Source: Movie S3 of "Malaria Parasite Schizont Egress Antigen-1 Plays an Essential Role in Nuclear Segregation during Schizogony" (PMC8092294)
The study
The authors tag the Plasmodium falciparum protein SEA1 and conditionally disrupt its gene in asexual blood-stage parasites growing in human red blood cells, to test what it does in schizont development and in egress (rupture of the infected cell and release of daughter merozoites). In the SEA1-HA:loxP line, rapamycin triggers removal of most of the gene; DMSO is the vehicle control and leaves it intact.

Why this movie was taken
It is the control (DMSO) movie, for comparison with a rapamycin-treated one. Live, highly synchronous mature schizonts were filmed around egress. Grey is transmitted light (it looks like DIC; not stated); blue is Hoechst, which stains DNA. Single panel. The printed clock, hard to read, seems to run from about 10:06 to 25:40, probably min:s; the frame count suggests about 5 s per frame (not stated). Scale bar 5 µm. The text cites the movie numbers slightly differently from the captions; the caption is followed here.

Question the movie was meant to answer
How do control schizonts behave over this period, and where is the DNA signal before, during and after any change?

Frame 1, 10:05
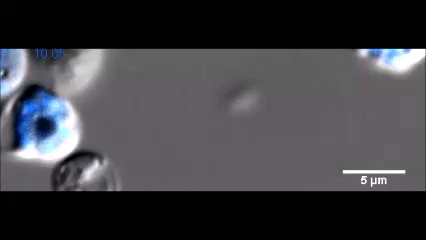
The main cell here is a human red blood cell filled by a mature *P. falciparum* schizont that has not yet ruptured. Its Hoechst signal surrounds a dark, DNA-free centre, most likely the digestive vacuole with its haemozoin crystal, the waste of haemoglobin digestion. The DNA is patchy rather than one mass, as expected when many nuclei have been produced, but overlapping nuclei cannot be counted, so this frame alone cannot show that each merozoite has one.

A schizont replicates its genome through repeated rounds of nuclear division in a shared cytoplasm, then segments so that each merozoite encloses a nucleus. Two membranes hold the merozoites in: the parasitophorous vacuole membrane and the red cell membrane. In other work, the kinase PKG triggers release of the protease SUB1; the vacuole membrane breaks first, then the red cell membrane, within minutes.

With SEA1 intact under DMSO, this movie sets the normal standard: whether the cells rupture, and whether DNA leaves packaged in individual merozoites. Disruption of SEA1 could alter either.

The cell's smooth, continuous outline and confined DNA put it before egress. Other Hoechst-positive cells lie at the field edges, while an adjoining cell without detectable Hoechst is probably an uninfected red cell.

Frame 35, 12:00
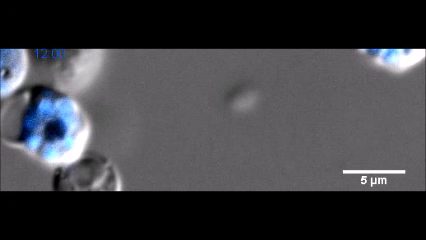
The schizont is still intact, and its many nuclei keep much the same packing: about a dozen overlapping Hoechst peaks ring the dark vacuole, and they become no more separate over these two minutes. This rosette fits merozoites packed around the haemozoin-containing residual body, each probably with its own nucleus, though overlap prevents a count. Nuclear division is far too slow to add nuclei in this time, and small differences in pattern can come from rotation or focus. The DNA image is renewed only about every 25 seconds, while transmitted light changes about every 5, so DNA positions in between are out of date.

The DNA-bearing mass and its vacuole also move together by nearly 1 µm, away from a widening DNA-free area on one side. That area could be host-cell cytoplasm or an overlapping neighbour. The opposite border advances too, so the cell is shifting or changing shape, not simply swelling. No DNA crosses the boundary, so neither membrane rupture nor merozoite release is visible yet.

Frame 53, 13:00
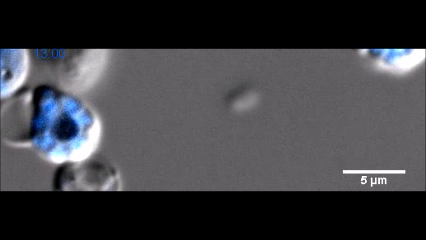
The schizont has not released its merozoites; it glides steadily away from the DNA-free area, by about 0.9 µm over the minute and somewhat faster after 12:35. Transmitted light shows the dark vacuole travelling with the outline. The DNA ring seems to wait and then jump at 12:55, but Hoechst is renewed only at 12:05, 12:30 and 12:55, so this is a sampled glide, not a sudden mobilisation of the nuclei. The border facing the open medium turns from smooth to scalloped by about 12:50, as if individual merozoites now press against it. That would fit loosening inside the cell, although some rotation could contribute.

Such a contour fits late pre-egress stages, when the vacuole membrane probably weakens or breaks before the red cell membrane. Neither membrane is labelled, so that order cannot be read here. Hoechst stays confined to the cell, so its outer barrier still holds.

A merozoite-sized round body drifts past in the medium but carries no clear matching Hoechst signal, and it did not visibly leave this cell.

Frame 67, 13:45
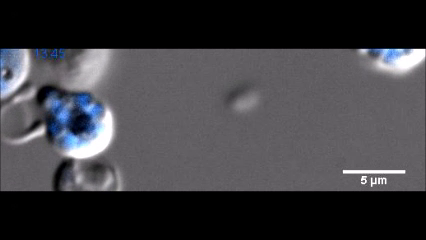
The schizont still holds all its merozoites, but it is rounding up and pulling off its neighbour, probably as its host red cell loses stiffness shortly before rupture. Vacuole, DNA ring and outer border travel together by about 1.2 µm, mainly in two quick steps, near 13:15-13:20 and in the last five seconds. The Hoechst-positive cells at the field edges stay put, so this is not stage drift.

As they part, the DNA-free area resolves into a separate, rounding cell drawn toward the schizont at its corners. Overlap with a neighbour therefore explains that area better than host cytoplasm, and adhesion or its release may contribute to the jumps.

The DNA spots are now more distinct, and the border beside them is knobbly, while the opposite side becomes a smooth arc. Loosely packed merozoites would fit, with vacuole membrane breakdown possible but unproven; rotation or focus may also help. No DNA escapes, so the red cell membrane still confines them.

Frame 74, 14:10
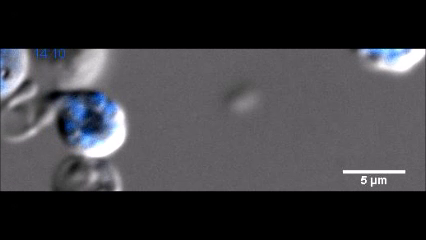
The schizont rounds up further and pulls away from its neighbour, still holding its merozoites. After creeping for about 15 seconds, it jumps near 14:00-14:05. In total the outline, vacuole and DNA ring move about 1.1 µm while the other infected cells stay in place. The neighbouring cell's edge remains drawn out toward the schizont's corner, where a dark knob has stretched into a strand. This suggests adhesion is resisting the pull, and its partial release would explain the jerky motion.

The side facing the neighbour is now a smooth arc, so its earlier scalloping may owe more to adhesion or orientation than to merozoites pressing on the membrane. The nuclei change arrangement in the fresh DNA image at 14:10 but stay as distinct as at 13:45, which rotation, focus or loosening merozoites could explain. At 14:05 the displayed DNA still dates from 13:45, so its apparent lag behind the outline is not swelling or leakage. The red cell membrane still appears intact.

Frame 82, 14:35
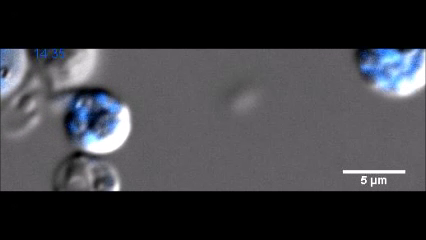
The main schizont has almost freed itself from its neighbour and still holds its merozoites. It moves less than half a micrometre, while the neighbour's drawn-out edge recoils and a gap opens by 14:35, leaving a short tail on the schizont's corner. That recoil supports adhesion as the resisting force. The outline is now nearly circular, and the Hoechst spots are at their most distinct so far, with small rounded units among them. Individual merozoites becoming visible as the vacuole membrane fails would fit, but so would a slight rotation or focus shift.

The bigger change is in the distant infected cell at the field edge. Its border shifts by almost 2 µm, slowly until 14:20, then faster, with the largest step in the last five seconds, while the drifting body stays put. Its DNA seems to lag at 14:30 only because that image dates from 14:10; the fresh one at 14:35 fills up to the border and is patchy, as in a mature schizont. Motion or rolling, perhaps pre-egress, is likelier than rupture: neither cell spills DNA.

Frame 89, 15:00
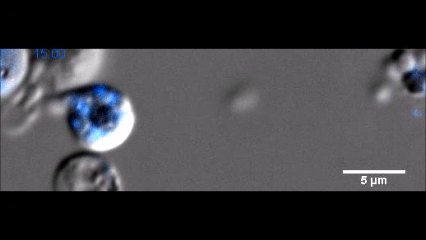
The distant infected cell undergoes egress, the first rupture in this movie. Its outline is still rounded and closed at 14:50. By 14:55 the smooth border has given way to small bodies spilling outward, and at 15:00 scattered merozoite-sized bodies surround a dark clump, probably the residual body with its haemozoin. The red cell membrane therefore opens within about five seconds. In other work, the membrane curls outward and buckles within about 0.4 seconds, helping to eject the merozoites (PMC4233320). The movement noted at 14:35 now looks like a pre-egress change.

The DNA shown at 14:55 still has the intact cell's shape because it was captured at 14:35. In the fresh image at 15:00 most of the concentrated Hoechst has left the visible area, some lies over and beside the dark clump, and one small, discrete spot lies apart, suggesting DNA packaged in a merozoite. One nucleus per merozoite cannot be confirmed.

The main schizont remains intact, its nuclei forming a ring around the vacuole. Its neighbour's rupture has not immediately triggered its own.

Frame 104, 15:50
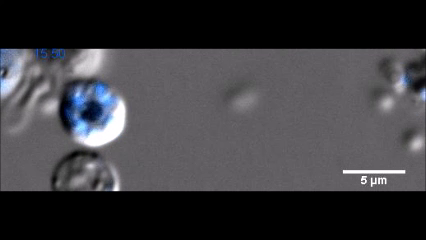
The main schizont loses the last link to its neighbours that is visible in this focal plane and rounds up, with its merozoites still enclosed. It shifts little until about 15:25, its corner drawn into a tail. By 15:50 it has moved about 0.7 µm toward the tail's side, and the corner is a smooth arc. The tether probably gave way, retracted or left focus, its tension helping to pull the cell. The nuclei rearrange but still ring the vacuole, so rotation or loosening remains possible. A faint Hoechst fringe at 15:40 is not leakage: that DNA image dates from 15:25, before the cell moved.

At the ruptured cell, dispersal slows within half a minute. One merozoite-sized body moves about 1.4 µm outward between 15:15 and 15:25, then barely shifts, while another stays near the residual clump throughout. This fits a brief expulsion followed by settling or adhesion. A Hoechst spot captured around 15:00 lies within 1 µm of where that body appears at 15:05, modestly supporting DNA packaged in merozoites. By 15:25 the body lacks clear Hoechst, perhaps because it is out of focus.

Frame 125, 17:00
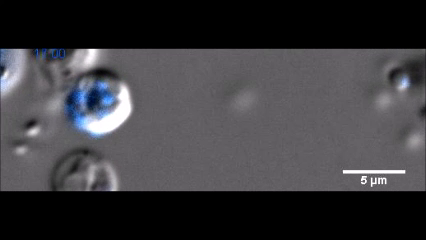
The main schizont rocks in place and then swings about 1.2 µm toward its upper neighbour between 16:50 and 17:00, still enclosing its merozoites. It is not quiet before that: from about 16:05 the outline shifts by up to half a micrometre one way and back between images, while the cell below stays put. Its nuclei keep nearly the same ring around the vacuole. Such back-and-forth motion of one loosely held cell could come from thermal jostling or flow against residual adhesion; a contraction or a sudden change in membrane tension is not needed. The Hoechst fringe on the trailing side at 17:00 is not leakage, because the DNA image dates from 16:40.

Beside it, wavy, Hoechst-poor material shortens and becomes two small bodies, perhaps membrane folds or strands retracting, beading or turning end-on. Their size alone does not make them merozoites.

At the ruptured cell, a Hoechst spot imaged at 16:40 sits on one merozoite-sized body, which strengthens the case for DNA leaving packaged in merozoites. Bodies farther out barely move, so active dispersal is over.

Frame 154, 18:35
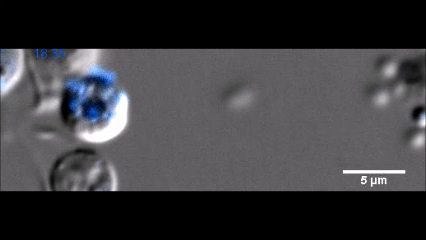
The main schizont still holds its merozoites, keeps rocking, and is mechanically tied to its neighbour. From 17:45 to 18:20 its near side is pulled straight, with a corner drawn toward that cell; it either re-adhered or kept a tether outside the earlier focal plane. Focus changes around 17:45, so the sharper rounded units around the vacuole, though consistent with separate merozoites, do not prove new loosening.

Between 18:20 and 18:35 the outline and vacuole move about 1 µm away from the neighbour. Tension release would fit, but so would another swing of a loosely tethered cell. The Hoechst spots cannot follow, because the DNA image dates from 18:20; one spot overlying the vacuole and others outside the border are therefore not escaping DNA.

Beside the schizont, the small bodies give way to thin, flexible strands, favouring membrane remnants over merozoites. At the ruptured cell, merozoite-sized bodies stay clustered; one carries Hoechst in the 18:20 image, while the dark residual clump has no detectable Hoechst by 17:55. Both again suggest DNA packaged in merozoites rather than left in the residual body.

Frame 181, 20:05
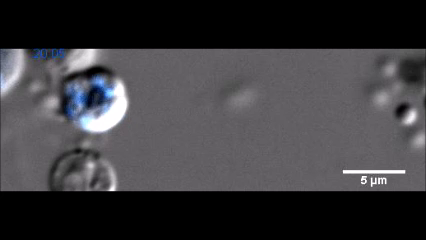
The main schizont is still intact, and it rocks back and forth instead of moving steadily away from its neighbour. Its outline shifts toward that cell by 19:05, recedes by 19:25, then swings by as much as 1.2 µm each way, ending about 0.9 µm nearer than at 18:35. An elastic tether, changing adhesion or surface fluctuations fit these reversals; thermal motion or local flow could supply the push, since the cell below stays still. The nuclei keep broadly the same ring around the vacuole, so the cell is mostly tilting or shifting rather than mixing its contents. The Hoechst fringe switches sides as the motion reverses, as expected when DNA is imaged only every 25 seconds and the cell moves in between, not from DNA leakage.

Beside the schizont, strands give way to blurred small bodies, probably beading membrane remnants. Among the ruptured cell's remains, one merozoite-sized body moves about 1 µm, mainly after 19:35, without clear Hoechst. Most others stay put, so passive drift or transient detachment is likelier than renewed dispersal.

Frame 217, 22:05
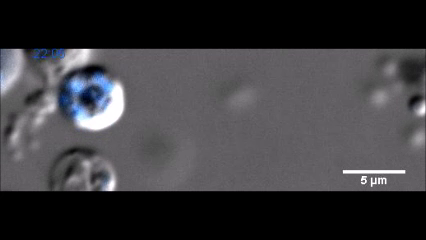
The main schizont stays sealed and rounds up, although its neighbour ruptured seven minutes earlier, so egress timing appears to be set cell by cell. Its drawn-out corner relaxes by about 21:05. It never settles: the outline shifts about 0.9 µm by 20:25, keeps rocking by up to 0.8 µm in single five-second steps, and swings back about 0.9 µm between 21:45 and 22:05. The excursions stay within a narrow range, as for a cell held loosely by an elastic tether or adhesion. Separate nuclei persist in a ring around the vacuole, with small changes that tilt could explain, and no Hoechst leaks out.

The beads beside it lengthen into a flexible, Hoechst-poor beaded strand running several micrometres outward, which strengthens the case for membrane remnants over merozoites. In other work, red cell membrane left after egress ends as a linked bunch of vesicles (PMC4233320).

The cell below shows its weak Hoechst spot clearly from about 21:15. A similar faint signal was there from 14:35 to 17:05 and faded in between, so a parasite or adhering DNA is probably rotating in and out of focus; no invasion was seen.

At the ruptured cell, one merozoite-sized body drifts about 1 µm without moving away from the residual clump, fitting passive wandering.

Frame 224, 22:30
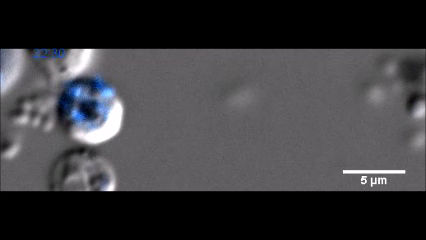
The main schizont swings away from its upper neighbour again, with its merozoites still enclosed. It barely moves until about 22:20, then shifts close to 1 µm toward the cell below, with more than half of that in the last five seconds. The neighbour's edge rounds up as the gap widens, so a loss of adhesion or tension is possible, but the size and speed match the rocking seen for several minutes, so no special event is needed. The vacuole and its surrounding nuclei mostly travel with the outline. A few Hoechst spots separate more clearly, which slight tilt or loosely packed merozoites could explain. The Hoechst fringe on the trailing side fits DNA and transmitted light being captured seconds apart in a moving cell, so the red cell membrane still appears sealed.

The beaded strand beside it folds and shortens into a cluster of beads, while a rounded body appears farther out, perhaps a broken-off end. This favours flexible membrane remnants that bead and possibly fragment, without clear Hoechst.

In the cell below, Hoechst persists around a dark, rounded body, strengthening the case for a parasite inside or attached. The ruptured cell's remains hardly change.

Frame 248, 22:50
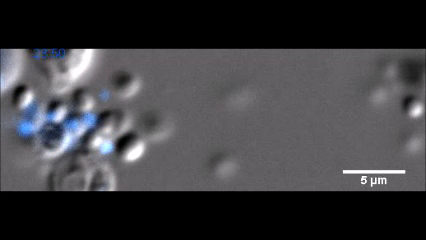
The main schizont finally undergoes egress, about nine minutes after its neighbour. By the printed clock, its border is still smooth and closed in transmitted light at 23:45; by 23:50 it is gone and merozoite-sized bodies are scattered over several micrometres. The DNA image paired with 23:45, evidently captured moments later, already shows spots up to about 5 µm from the cell's centre, so rupture and first dispersal fit within five seconds. Such speed fits red cell membrane rupture, with curling and buckling of the membrane probably helping to expel the merozoites, as in other work (PMC4233320).

Before this the schizont only rocks by up to about 1 µm, with no obvious swelling, while a strand bends beside it. From 23:20 its interior fills more evenly to the border, perhaps because merozoites have loosened or the cell has tilted; its nuclei look no more distinct than before.

The Hoechst signal now breaks into discrete, roughly micrometre-sized spots among the bodies, with some blurred signal between them, supporting release of DNA packaged in individual merozoites. A dark, rounded remnant is probably the residual body with haemozoin. Spots and bodies were not imaged at the same instant, so one nucleus each remains unproven. Because a blurred body was already outside the cell at 23:35, not every distant body must come from this rupture.

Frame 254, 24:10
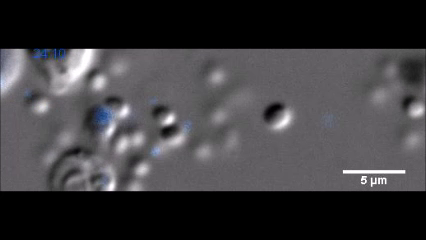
The freed merozoites continue to disperse, mostly into the open medium away from neighbouring cells. By 24:10 on the printed clock, the cluster has opened into scattered bodies, and one rather large body, about 2 µm across and perhaps more than one merozoite, lies about 14 µm from the dark remnant. If it is the same body, it moves 4-5 µm per step from 24:00 without slowing. Elastic recoil alone should stop almost at once in such a viscous setting, so local flow or merozoite motility probably contributes; the first ruptured cell's remains stay put, probably adhered.

The DNA is next imaged at 24:10; until then the display repeats the pattern captured around 23:45 while the bodies move, so mismatches in between say nothing about packaging. The new pattern shows faint discrete spots spread outward, supporting packaged DNA. Stronger signal overlies the dark remnant, perhaps merozoites or nuclei still attached, but not proof of unpackaged DNA.

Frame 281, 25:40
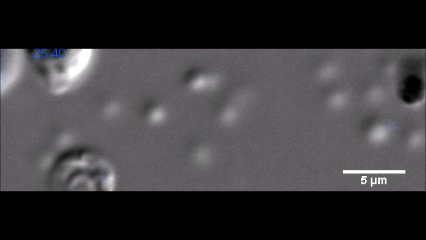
The released merozoites have mostly been carried away, completing this schizont's egress. The dense cluster present until about 24:40 thins by 25:10 to scattered bodies, which move mainly toward the first ruptured cell's remains. The dark residual body, probably haemozoin-bearing, drifts about 25 µm the same way by 25:40, with pauses and faster stretches. It has no motility of its own, so local flow now explains the dispersal better than merozoite motility or recoil. A few blurred bodies barely move, probably stuck to a surface.

The residual body separates from the 24:10 spot as it drifts, and it has no detectable Hoechst in the fresh images at 24:35, 25:00 and 25:25, so the strong signal over it at 24:10 probably came from merozoites or nuclei beside it. Compact Hoechst spots at 24:35 and 25:00 instead lie on or near small bodies, strengthening the case for packaged DNA. The field loses most Hoechst because merozoites leave or go out of focus, not necessarily because DNA disperses.

Both adjoining cells remain intact, with no visible invasion. Both control schizonts therefore ruptured abruptly about nine minutes apart, but one nucleus per merozoite stays unproven.

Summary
A *Plasmodium falciparum* schizont packs its many nuclei into merozoites inside one red cell, held by the vacuole and red cell membranes. In other work, PKG and SUB1 signalling breaks the vacuole membrane first, then the host membrane, within minutes (PMC10325081). Here the main control schizont keeps its nuclei around a dark, probably haemozoin-bearing centre from 10:05, pulls off a neighbour and rounds up by 14:10, then rocks in place by up to about 1 µm from about 15:25. A second infected cell, at the field edge, ruptures between 14:50 and 14:55, scattering merozoite-sized bodies around a dark remnant. The main schizont stays sealed for about nine more minutes, then loses its outline between 23:45 and 23:50 on the printed clock. Its DNA separates into compact spots among the freed bodies. By 25:40 the bodies have thinned out and the dark residual body has been carried about 25 µm, probably by local flow. Vacuole membrane rupture could not be seen.

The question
The movie answers it partly. Rupture is clear: both mature control schizonts egress within about five seconds, at 14:50-14:55 and 23:45-23:50. Before rupture, DNA stays inside the cell as patches or separate spots around the vacuole (10:05, 14:10, 22:05). During the second rupture it breaks into discrete, roughly micrometre-sized spots. Afterwards some spots lie on or near small bodies (16:40 and 18:20 for the first cell, 24:35-25:00 for the second). Both dark residual bodies have Hoechst over or beside them at first but none later (by 17:55 and 24:35). This supports DNA leaving in merozoites. One nucleus per merozoite is unproven, because nuclei overlap, bodies leave focus and Hoechst is imaged only every 25 seconds. The effect of SEA1 loss needs the rapamycin movie; in the one companion rapamycin example, a large DNA-positive residual mass persists after rupture.

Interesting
1. After rounding up, the schizont rocks back and forth by up to about 1 µm for eight minutes before egress, while the cell below stays still. The motion is clear and confined, as for a loosely tethered cell; thermal motion, flow, adhesion or changing host membrane tension could each contribute. Film isolated and touching schizonts with membrane and vacuole markers, with and without PKG inhibition.

2. A folded, Hoechst-poor cell outline beside the schizont (14:10) gives way to small bodies (17:00) and a beaded strand (22:05). It could be membrane from a collapsing red cell or the ghost of an earlier egress; red cell membrane left after egress ends as a linked bunch of vesicles in other work (PMC4233320). I am moderately confident it is membrane, but not of its source. Label red cell membranes and spectrin, and image in three dimensions.

3. Two synchronized schizonts rupture nine minutes apart, suggesting each cell sets its own timing and that the first rupture is not an immediate trigger for the second. Confidence is low with two cells. Compare egress times in many cells released together from a PKG inhibitor, by distance from rupturing neighbours.

